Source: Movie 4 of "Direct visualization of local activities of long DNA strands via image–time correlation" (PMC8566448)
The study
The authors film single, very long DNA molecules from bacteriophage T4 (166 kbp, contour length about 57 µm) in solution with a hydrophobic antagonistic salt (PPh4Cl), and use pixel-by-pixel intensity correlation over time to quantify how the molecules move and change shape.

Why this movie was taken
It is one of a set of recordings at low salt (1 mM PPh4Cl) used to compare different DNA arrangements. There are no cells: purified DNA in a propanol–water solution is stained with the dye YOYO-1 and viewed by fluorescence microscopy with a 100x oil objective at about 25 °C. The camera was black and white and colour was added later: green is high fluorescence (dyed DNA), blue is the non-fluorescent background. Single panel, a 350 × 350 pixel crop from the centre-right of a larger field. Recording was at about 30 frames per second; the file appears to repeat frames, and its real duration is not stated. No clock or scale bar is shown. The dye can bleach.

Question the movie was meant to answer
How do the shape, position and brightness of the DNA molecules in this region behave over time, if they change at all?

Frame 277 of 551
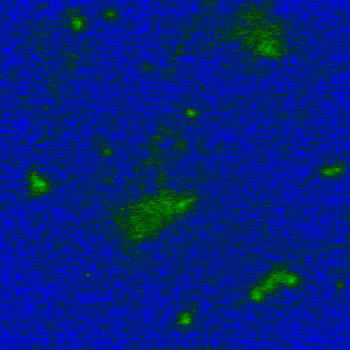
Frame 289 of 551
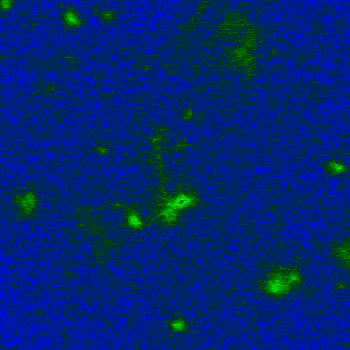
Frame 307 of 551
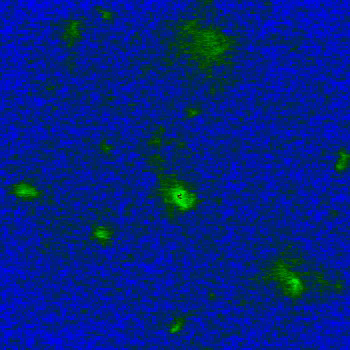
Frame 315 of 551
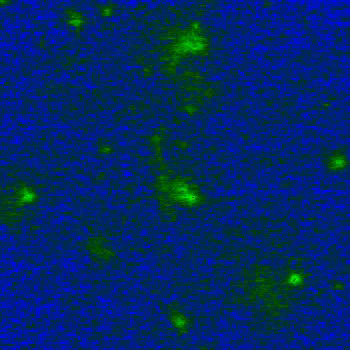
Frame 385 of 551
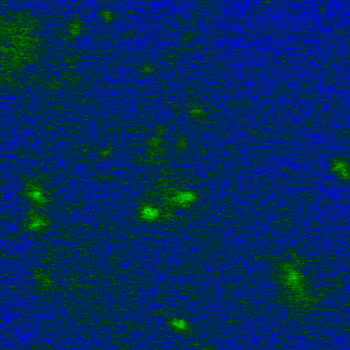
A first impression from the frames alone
Passing coils seem to strip DNA from held chains. Seen: twice, a mobile body overlaps a held body and the held one is then much dimmer. At lower right a large body with an incoming patch (299-307) becomes a small spot plus a cloud (315). At upper left the second coil passes from 346 to 378, and the upper half is faint afterward. My notes estimate that about a third of the signal remained each time, and that the first cloud carried roughly twice what the incoming body brought. Inference: entanglement or salt-mediated sticking may let a drifting chain pull away DNA that is already cut or weakly held, which would make loss contact-dependent. A later contact caused no loss, so the effect is not universal, and coincidental photocleavage remains possible.

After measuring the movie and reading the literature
Held DNA sheds pieces; contact's role unproven
Two surface-held DNA molecules in one film really do lose about two thirds of their glow while another molecule drifts over them, but held DNA also broke three times with nothing seen touching the break and survived two other contacts, so contact is not shown to be the cause and cutting by light and dye is the likelier, though untested, reason.

The first reader saw two held DNA bodies dim after a mobile body crossed them. That is real. At lower right an end-held molecule of 75,300 units met a patch of 36,300; together they read 115,800. Within a few frames a diffuse cloud left, and the anchored spot kept 24,800, one third, without recovery. The cloud held roughly twice what the patch brought, though the wide box used for it is rough. At upper left the held remnant fell from 23,600 to about 9,000 under a large coil, while a piece moved off up-left. A fixed spot beside it kept its signal. Whether that coil gained DNA could not be measured.

Does contact cause the loss? The direct tests cannot be run: there is one colour, one lamp level and one field. What can be counted is mixed. In this film 2 of 4 clear contacts were followed by loss. The lower-right remnant met another coil at 371-396 unharmed, and a body slid along the upper-left strand at 78-98 leaving it whole. Three clear losses came with no contact seen at the break: the lower-right remnant at 442, Movie 2 at frame 50-51, and Movie 9 near 431. Contact is therefore neither necessary nor sufficient.

Some results favour contact. A rate test with windows set by eye gives p of 0.03 to 0.13 depending on which bodies and events are included; it was made after the fact. The upper-left strand broke at 224, four frames after a small body reached it, and the Movie 5 break lies beside a bright node.

The sample is T4 DNA stained with YOYO-1 under a 365 nm lamp, with no antioxidant named in the methods read. PMC5561226, sharing an author, filmed light-driven breakage of the same dye-stained DNA. In both large losses the anchored end stays and the free arm leaves, as after a cut. The source paper describes this film only as strands becoming globules, with one correlation curve, and its supplement adds nothing.

I take light-induced cutting with coincident passage as most likely (about 0.70, inferred, cause untested). A contact trigger on nicked chains stays open at about 0.20. What is seen is two step losses during contact; what is new beyond known photo-breakage is only that timing.

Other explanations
1. Contact-assisted stripping of an already nicked chain, by hooking or salt-mediated sticking. FOR: 2 of 4 clear contacts followed by loss, rate test p = 0.03-0.13, signal leaving with the cloud at lower right, a body near the 224 break, a node at the Movie 5 break. AGAINST: 3 clear breaks with no contact seen, 2 of 4 contacts without loss, no pull of the held chain towards the coil resolved, coil gain at upper left not measurable. The needed test (loss rates with and without contact in many fields, or two-colour DNA) could not be run. Likelihood about 0.20.

2. The held body was two chains and the weakly attached one let go. FOR: the paper speaks of two or three strands here; the lower-right body is three times its remnant. AGAINST: it moved as one body with a fixed end for about 300 frames. Likelihood about 0.09.

3. Bleaching, focus, gain or display artefact. AGAINST: steps are permanent, the upper-left neighbour spot is steady, and signal reappears in the lower-right cloud. FOR a small part: the lower-right body drifted down from 96,900 to 81,400 over frames 60-250, and the background median rose from 28 to 39 near frame 312. Neither gives a step to one third. Likelihood about 0.01.

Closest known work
PMC5561226 (opened in passages): single YOYO-1-stained T4 DNA molecules filmed breaking under illumination, two-step kinetics. Same: DNA, supplier, dye, step-like breakage, one shared author. Differs: 450-490 nm light, 2-mercaptoethanol added, much lower DNA concentration, no antagonistic salt, no encounters. Left as new: only the timing of two losses within contacts, which is not established as causal.
PMC4557362 (not opened, abstract opening only): intercalating dyes perturb DNA structure and stability.
PMC11841032 and PMC6432451 (not opened): dynamics of entangled DNA. Four searches showed no report of a passing chain removing DNA from a held one; the search covers titles and abstracts only.

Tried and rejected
Fixed rectangular apertures gave biased baselines because neighbours entered the background frame; replaced by masked background. Automatic detection of bodies beside the upper-left strand failed, since a fixed side node near 68 px and the fluctuating upper segment kept it above threshold in every frame; the kymograph was read by eye. Spot widths as a focus check were uninformative for weak spots lost at the edge. Coil flux before and after the upper-left encounter could not resolve the expected gain. The 224 break was dropped as a clean no-contact control after the close view. The clustering of breaks late in the film was not tested and is no longer used as evidence. Movies 1, 3, 6, 7, 8 and 10 were not examined.

